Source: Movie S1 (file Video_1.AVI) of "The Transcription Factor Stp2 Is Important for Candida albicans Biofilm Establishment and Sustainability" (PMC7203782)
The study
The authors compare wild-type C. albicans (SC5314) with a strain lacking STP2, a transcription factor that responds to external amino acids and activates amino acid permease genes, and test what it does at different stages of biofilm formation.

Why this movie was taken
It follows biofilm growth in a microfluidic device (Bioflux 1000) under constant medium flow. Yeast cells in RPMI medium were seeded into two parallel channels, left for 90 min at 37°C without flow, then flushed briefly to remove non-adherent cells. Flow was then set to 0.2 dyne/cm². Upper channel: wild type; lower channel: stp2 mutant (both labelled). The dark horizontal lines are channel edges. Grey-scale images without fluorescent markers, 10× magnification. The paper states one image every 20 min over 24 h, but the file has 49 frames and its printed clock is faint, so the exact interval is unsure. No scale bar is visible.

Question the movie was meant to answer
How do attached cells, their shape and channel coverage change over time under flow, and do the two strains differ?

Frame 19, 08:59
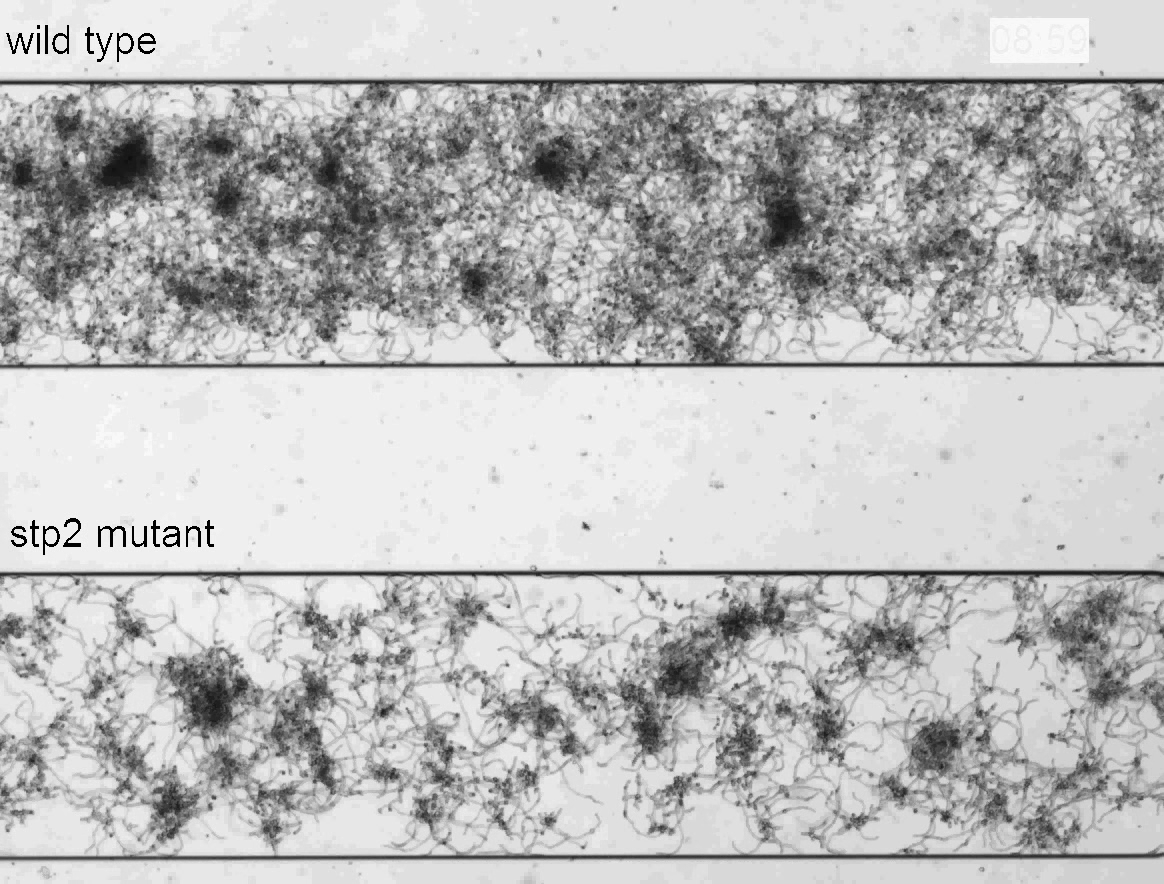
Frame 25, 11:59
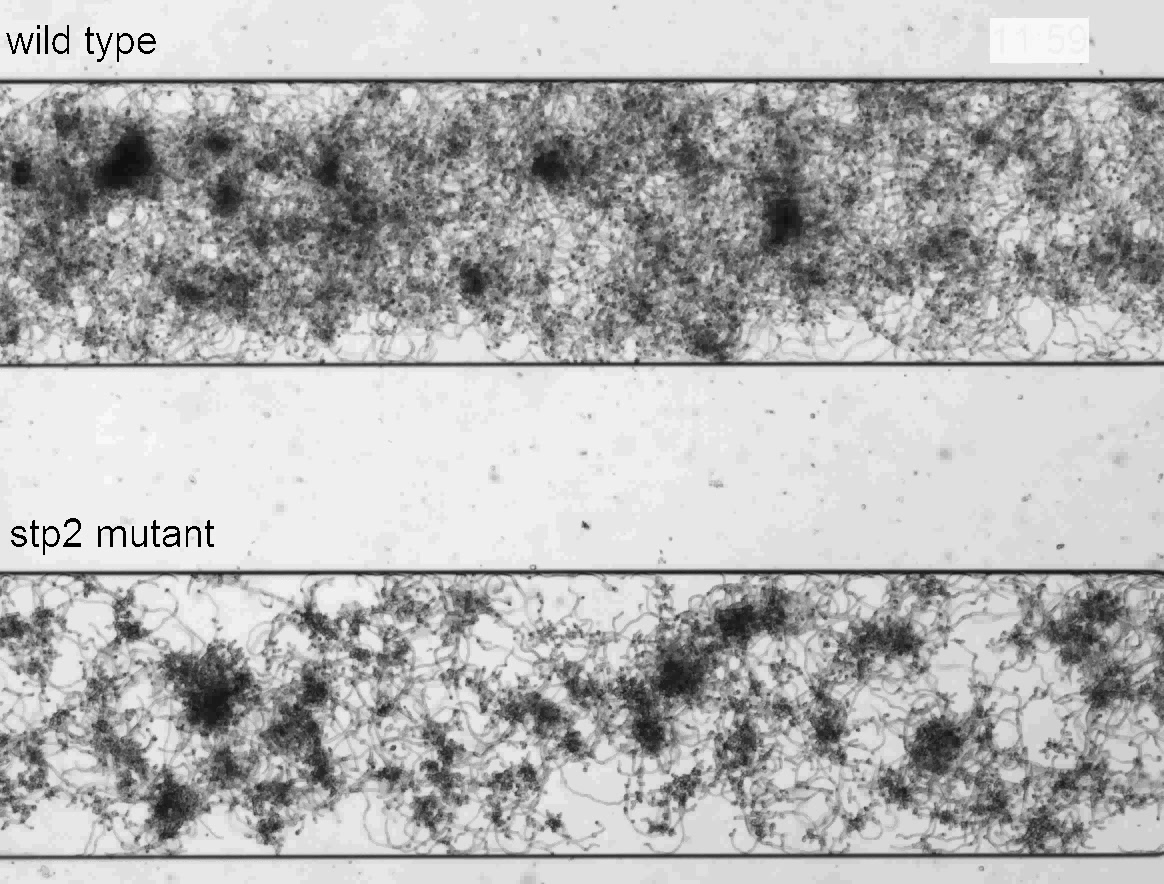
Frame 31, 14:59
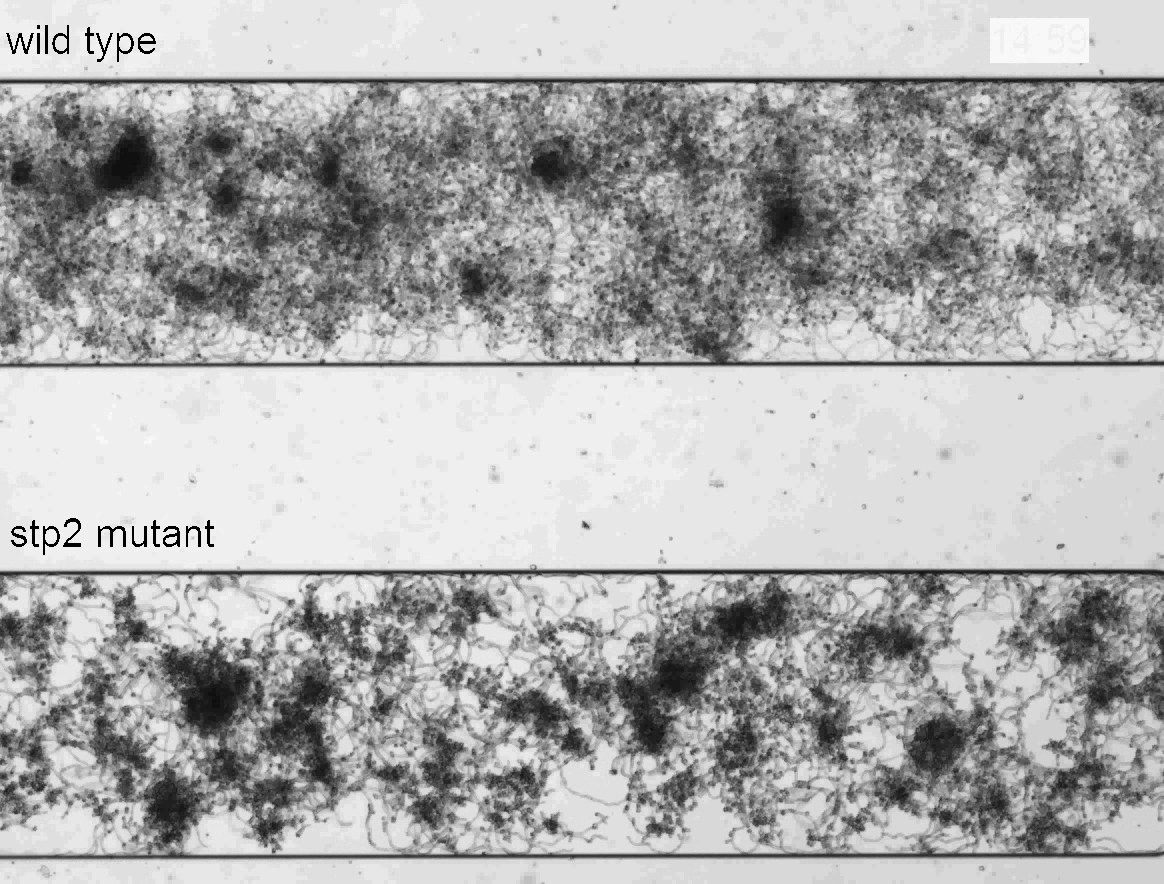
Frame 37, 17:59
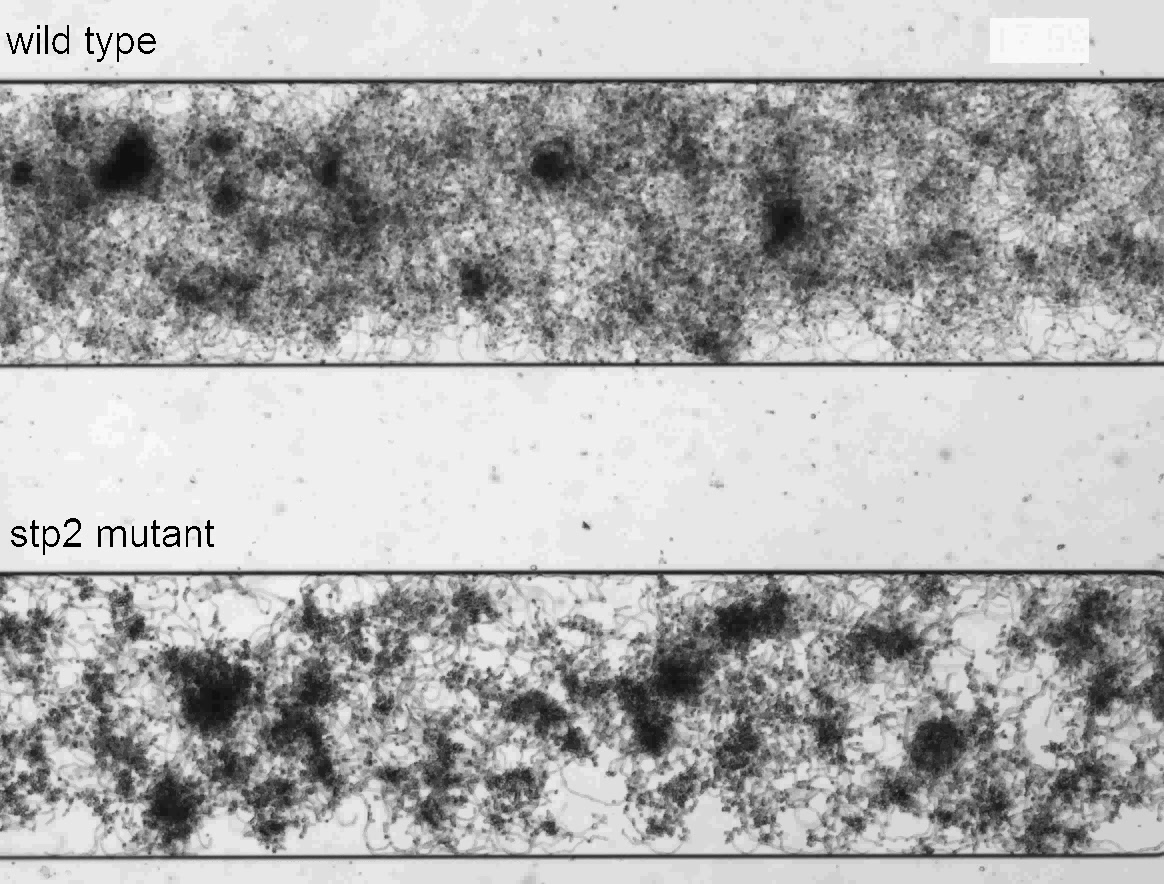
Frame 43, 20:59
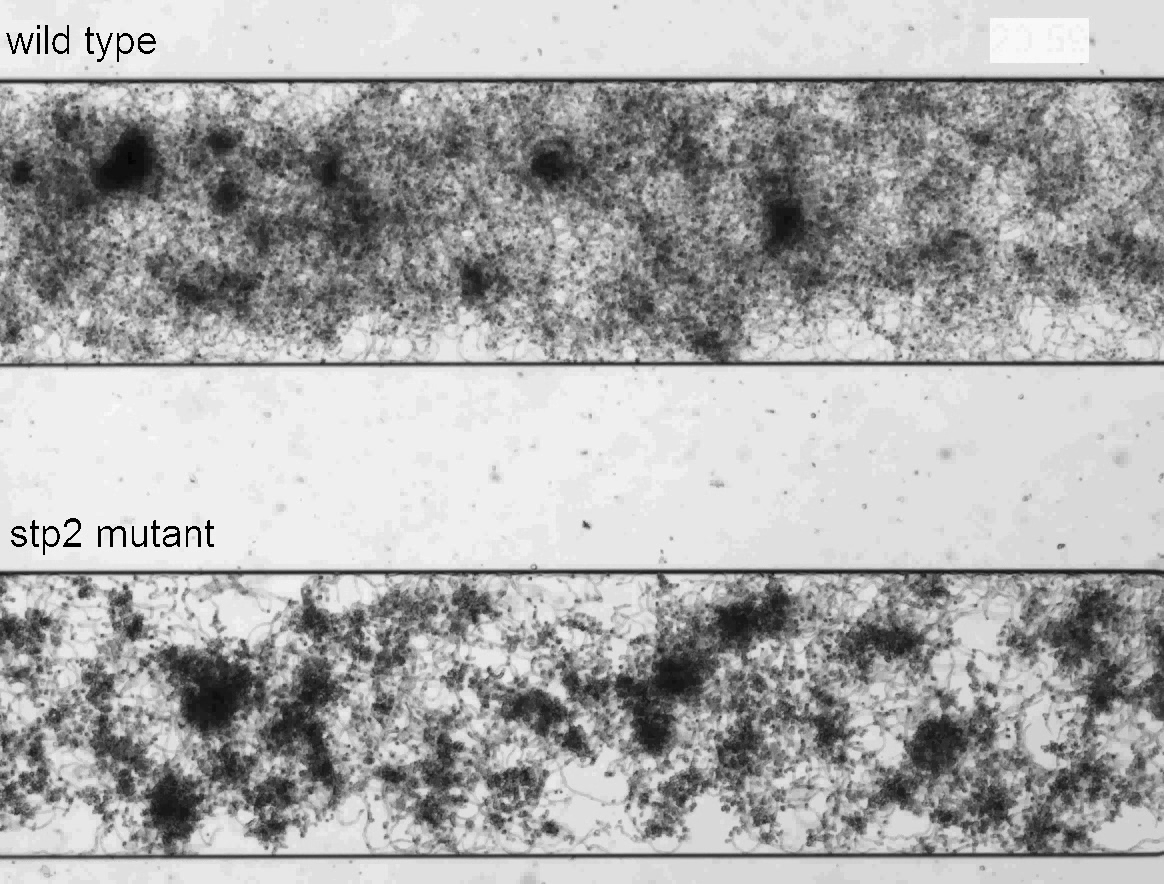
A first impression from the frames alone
The mutant arrests hours later, but at a similar total biomass to the wild type and with floor still bare. Seen: mutant growth stops between about 13.5 and 15 h, in the same direction along the channel, when its light-blocking biomass is close to the wild type's at its own stop. About a fifth of its floor is still bare. Inference: a common biomass ceiling despite different start, timing and layout points to a limit set by each channel's supply rather than by space, a fixed clock or Stp2. If so, the 24 h endpoint understates differences between strains, because the mutant has several extra hours to catch up. The mutant stop also sweeps more slowly (about 1.5 h against 40 min), as expected if a smaller net growth rate moves a depletion front more slowly.

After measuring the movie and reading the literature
Two yeast biofilms stop at similar mass
In one movie, a mutant yeast film that starts sparser and grows more slowly than the normal strain slows almost as sharply about 4.5 hours later, at a roughly similar light-blocking mass and with about a fifth of its floor still bare; a limit on food or oxygen along the channel would fit, but was not tested.

What was not tested comes first. There is one movie with one channel per strain; flow was not varied, its direction is unmarked, and light loss is not calibrated to mass. The cause of the stop is therefore inference.

The observation stands. With the clock at 30 min per frame, wild-type optical density breaks at 9.84 h and the mutant's at 14.4-14.6 h. Growth falls 6-11 fold, then creeps on; 72 of 72 blocks in each channel slow more than two-fold. Zero drift, a steady gap at both stops and the absence of a break in either lane at the other's stop exclude a device-wide event.

Mean density at the stops is 0.232 and 0.217, ratio 0.93 (0.80-1.07), but 0.77-1.09 by metric, because the mutant is clumped. Similar is fair; equal is not shown. The mutant leaves 19-25% of its floor bare, the wild type 8-12%.

The right third stops before the left in 6 of 6 rows in both channels. In the wild type local density hardly matters: the densest block of a column stops 0.03-0.14 h before the sparsest. In the mutant dense blocks stop about 0.4 h earlier on average, with wide scatter, so independence there is not established.

Something varying along the channel, such as medium or oxygen, is the natural candidate; self-clogging or waste could look the same. Two tests went against the simplest version. Flow direction could not be recovered. A depletion front predicts a mutant sweep 0.7 times as fast; I measure 0.38 times, in the right half only. The first reader's speed argument holds in sign alone.

The paper already plots the timing and level: Fig. 7A has knees near 7.5, 10 and 15 h for overexpressor, wild type and mutant, at 0.335-0.355 by eye. Its text calls the mutant plateau delayed and lower. Fig. 7C shows replicate growth rates but not plateaus, so the common level cannot be checked across replicates. Static films also end at similar density but with lower stp2 activity (Fig. 6), which argues against identical demand per mass.

The practical corollary holds in this movie: the mutant has about half the wild-type density until 9.5 h and 94% at 24 h. Nutrient depletion along slow channels is known in bacteria (PMC13059767). What is left is a Candida example, seen in two channels, with a plausible but untested cause.

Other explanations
(1) Self-clogging under set-pressure flow, so flow falls and the channel starves (about 20%). For: abruptness, similar biomass. Against: stop staggered within one field; about a fifth of mutant floor open. Flow was not recorded; untested, and itself a form of supply limit.

(2) Accumulated waste, pH or secreted inhibitor (about 10%). Same order along the channel; untested.

(3) Coincidence of two strain-specific plateaus (about 13%). For: n=1 per strain; ratio interval 0.80-1.07; metric range 0.77-1.09; replicate plateaus unpublished. Against: three knees of similar level in Fig. 7A.

(4) Optical saturation or channel height (about 2%). Against: sparse and dense blocks slow (72/72 each); capture of bare floor also falls (mutant 0.15-0.17 -> 0.07-0.08; WT 0.30 -> 0.12); pixels with OD above 0.7 are 2-4%.

(5) Shared clock or device event: excluded for the main stops by the 4.5 h difference and no cross-break. Unequal private reservoirs are not excluded.

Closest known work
PMC7203782 (opened): same experiment; Fig. 7A already plots plateau time and level. Not there: order along the channel, local-density test, supply reading.

PMC13059767 (opened): nearest on mechanism. Bacteria in slow microchannel flow deplete nutrients and grow less towards the channel end; faster flow abolishes the gradient. Differs: bacteria, nutrient-limited medium, flow actually varied, no abrupt stop at a common mass.

PMC6503106 (opened): chemostat theory and Enterococcus biofilm; growth tied to dilution rate.

PMC5715965 (opened): C. albicans flow-cell densitometry; names nutrient supply as a possible limit at low velocity, but reports growth beyond 30 h at 0.4-0.8 dyne/cm2 in a larger recirculating system.

PMC6707306 (opened) and PMC8265656 (opened): Candida under flow; no common ceiling found in the passages read.

Left as new: a Candida film slowing in order along the channel in 2 of 2 channels, with little local-density dependence in WT. Weise 2020 and Gulati 2017 were not found in the index, so they are unread.

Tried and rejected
Drift, lamp change, saturation and a global event as cause. Local crowding as the main stop cue in WT; in the mutant only weakened. Equal cumulative biomass-time: 1.12 vs 1.38 OD.h, no better a common quantity than biomass. Flow direction from tile displacement and growth bias: no consistent sign. Quantitative depletion front: misses by about two-fold. Exact equality of biomass: not shown. A sweep across the whole mutant field: rejected, right half only.

